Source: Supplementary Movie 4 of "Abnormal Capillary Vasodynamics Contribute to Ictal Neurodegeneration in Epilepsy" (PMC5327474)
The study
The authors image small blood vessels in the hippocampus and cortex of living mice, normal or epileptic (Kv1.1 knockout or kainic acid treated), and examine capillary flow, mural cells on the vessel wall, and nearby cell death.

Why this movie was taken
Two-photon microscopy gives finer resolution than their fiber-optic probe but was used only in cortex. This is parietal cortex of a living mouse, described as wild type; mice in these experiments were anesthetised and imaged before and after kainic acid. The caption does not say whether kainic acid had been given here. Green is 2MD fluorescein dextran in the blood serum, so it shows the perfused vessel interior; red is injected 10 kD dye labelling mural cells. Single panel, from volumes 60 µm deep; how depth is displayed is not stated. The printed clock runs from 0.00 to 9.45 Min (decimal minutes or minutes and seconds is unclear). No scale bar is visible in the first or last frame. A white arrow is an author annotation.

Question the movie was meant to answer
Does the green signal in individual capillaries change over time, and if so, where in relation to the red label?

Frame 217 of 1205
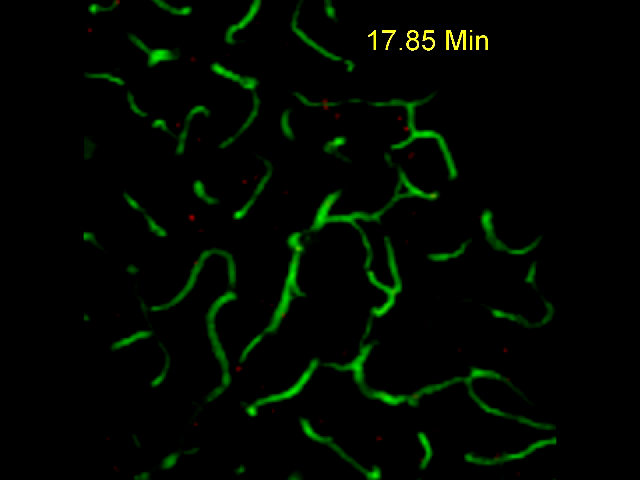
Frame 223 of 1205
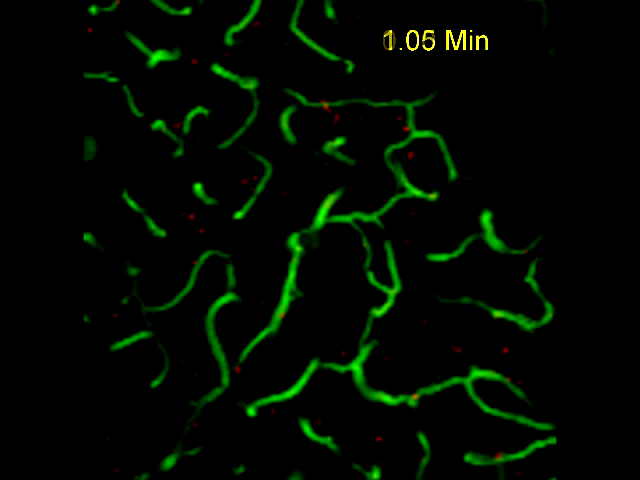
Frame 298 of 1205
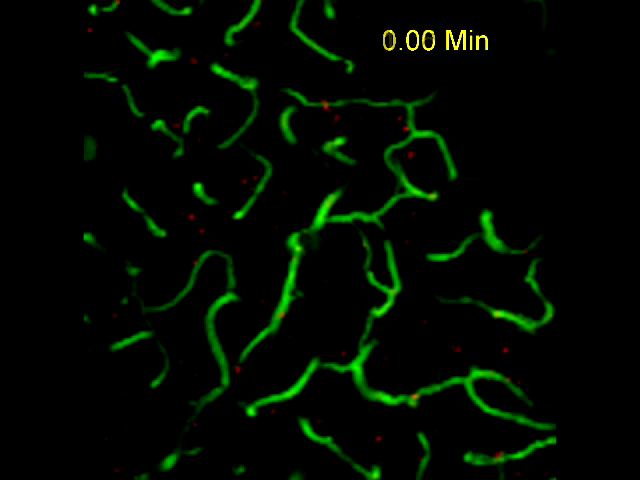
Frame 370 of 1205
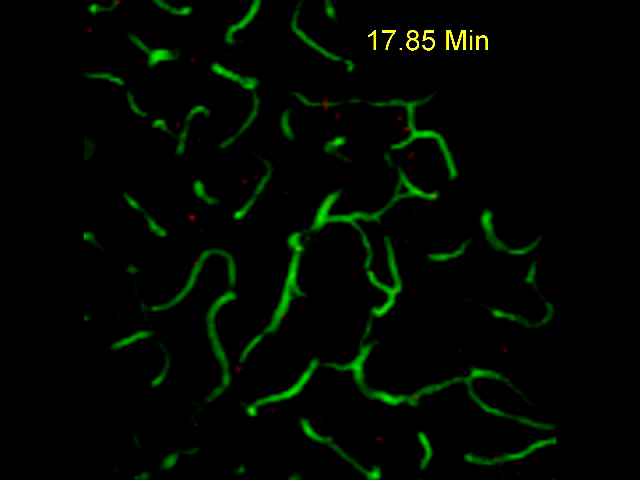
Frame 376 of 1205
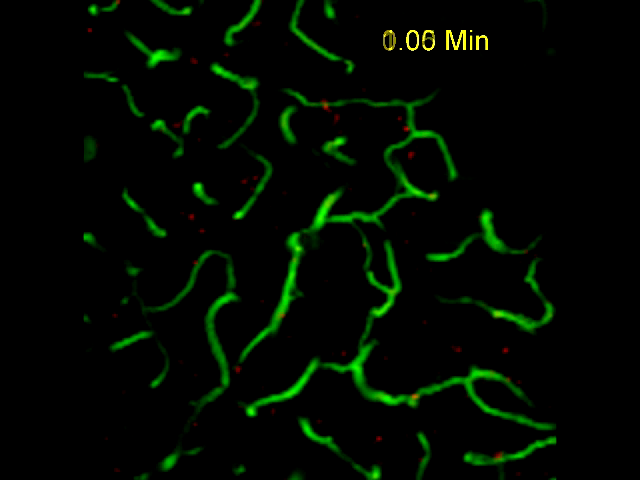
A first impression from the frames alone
A plasma-free break moves along one connecting capillary and then clears. Seen: the column is continuous at 3.15 min, broken at 5.25 to 7.35 and continuous by 8.40. The break lies mid-branch at 5.25 and nearer the upper end at 6.30, while thicker neighbours barely change. No mural spot sits at the break. Established: plasma dextran is excluded by blood cells, so a lodged cell leaves a dark gap. Inference: a slowly moving or repeatedly replaced cell plug fits better than a clamp at one pericyte. The interruption spans three successive volumes, but separate brief stalls would look the same.

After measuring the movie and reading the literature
Brief cell-sized gaps in one brain capillary
In one thin capillary of a living mouse's cortex, cell-sized dark gaps appear at changing places in three successive scans about a minute apart and then clear, which looks like brief stalling of blood cells, although no cell was labelled and flow was not measured.

The tests that would settle the cause (a cell label, flow speed, raw slices) cannot be run on this file. What can be tested is whether the gap is real and whether it stays at one point.

It is real in the displayed data, and it does not stay at one point. The file is one 18-volume recording replayed about sixteen times, so the long frame range is one event: 4 gaps in 3 of 18 volumes, in one branch of one mouse. The branch falls to 9% of its usual brightness mid-branch at 5.25, to 13% nearer the upper end at 6.30, and has two shallower gaps at 7.35, one at each end, with bright plasma between. The reader missed the lower one. No gap remains at 8.40. Drift was under 0.4 pixel, the field did not darken, and flanking vessel kept its brightness at all 4 gaps.

Capillaries are about as wide as a blood cell, so in dyed plasma a halted cell shows as a dark gap. Gaps 2-6 um long at changing positions fit cells halted or creeping in a slow capillary, at about 70%. That is inference. Two gaps at once fit different cells better than one travelling plug, but one volume per minute cannot separate the two.

Several measurements do not help this reading. The gaps hold no red label, but their distance to the nearest red spot (13-32 um) is ordinary for thin vessels here, so it does not argue against mural cells; 7 of 34 dark patches elsewhere do lie within 9 um of red. Another capillary breaks in the same 5.25 volume, so a lost plane cannot be excluded. The flank width is constant, but the lumen inside a dark gap cannot be measured.

The branch is not special: breaks appear in three other capillaries of this movie. None of the four other movies opened can test it.

All five panels of Fig. 4S-W skip 5.25-7.35 and point elsewhere. The paper does show black red cells and red-cell blockage in hippocampus. The nearest paper, PMC10495839, reports that brief stalls are common in mouse cortex, mostly under 8 s, and that z-stacks see each capillary only briefly.

Verdict: a sound observation with an ordinary likely explanation and little left as new. It is a caution that a break in plasma dye need not be a mural-cell vasospasm.

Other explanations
Probabilities here are of the cause of the gaps, with red-cell stalling at 70%.
1. Artefact: lost plane, focus shift or clipped display in this thin, dim branch (about 14%). For: the right loop breaks in the same 5.25 volume; 34 dark patches pass the field-wide survey, many with dimmed flanks or at shifting vessels, so transient darkness is common in this processed movie; raw planes unavailable. Against: drift at most 0.35 px, no field-wide rise in dark pixels, flanks kept at 1.01-1.27x.
2. Constriction of the wall by a mural cell, the authors' model (about 10%). For: unlabelled mural cells are possible; 7 of the 34 dark patches elsewhere lie within 9 um of red, so the distance test does detect near cases and constriction elsewhere is not excluded. Against here: several positions along about 20 um, nearest red 13 um, flank width at y 334 constant at 4.6-5.2 um to 16.80. Lumen width inside a dark gap cannot be measured.
3. Leukocyte or platelet plug (about 6%): short for a leukocyte, but no label.
Within cell stalling, 'one plug creeping from y 327 to 320 to 319' is possible (about 10% overall); the second gap at y 344 speaks against it as the whole account.

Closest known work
Nearest: PMC10495839 (opened, passages), Bessel-beam two-photon imaging of stalls in mouse cortical capillaries: most last under 8 s, incidence 13% (young) or 27.5% (old) at 1.75 s sensitivity, and z-stacks see each capillary only for a fraction of the time. Same: transient stalling in mouse cortex. Differs: continuous sampling; positions of gaps within one branch not the point in the passages read. Left as new: only that gaps in one branch sat at several positions, which is an expected consequence.
PMC12340613 (opened, passages): brief stalls in healthy mice, mostly one time point, some capillaries stalling repeatedly; measures oxygen.
PMC11537984 (opened, passages): leukocytes and red cells stalling near pericyte somata in Alzheimer mice; here no red label in the gaps.
PMC8962364 (opened, passages): more stalling after pericyte loss, by OCT angiography.
PMC5327474 (source, opened): red-cell and leukocyte blockages in hippocampus.

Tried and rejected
Independent recurrence across frames 170-1019: rejected, the file replays one recording. Drift, bleaching or whole-field dropout at 5.25-7.35: not found. Red label in the gaps: none. Distance to red as an argument against mural cells: dropped, because the gaps are no farther from red than thin-vessel pixels in general. One break moving upward: not accepted, a second lower gap exists at 7.35. The branch as special: rejected, similar breaks occur in 3 other capillaries. The survey's 34 dark patches as a count of stalls: rejected, since it also picks up vessels that shift or dim. Crossfaded frames can mimic intermediate positions and were left out.

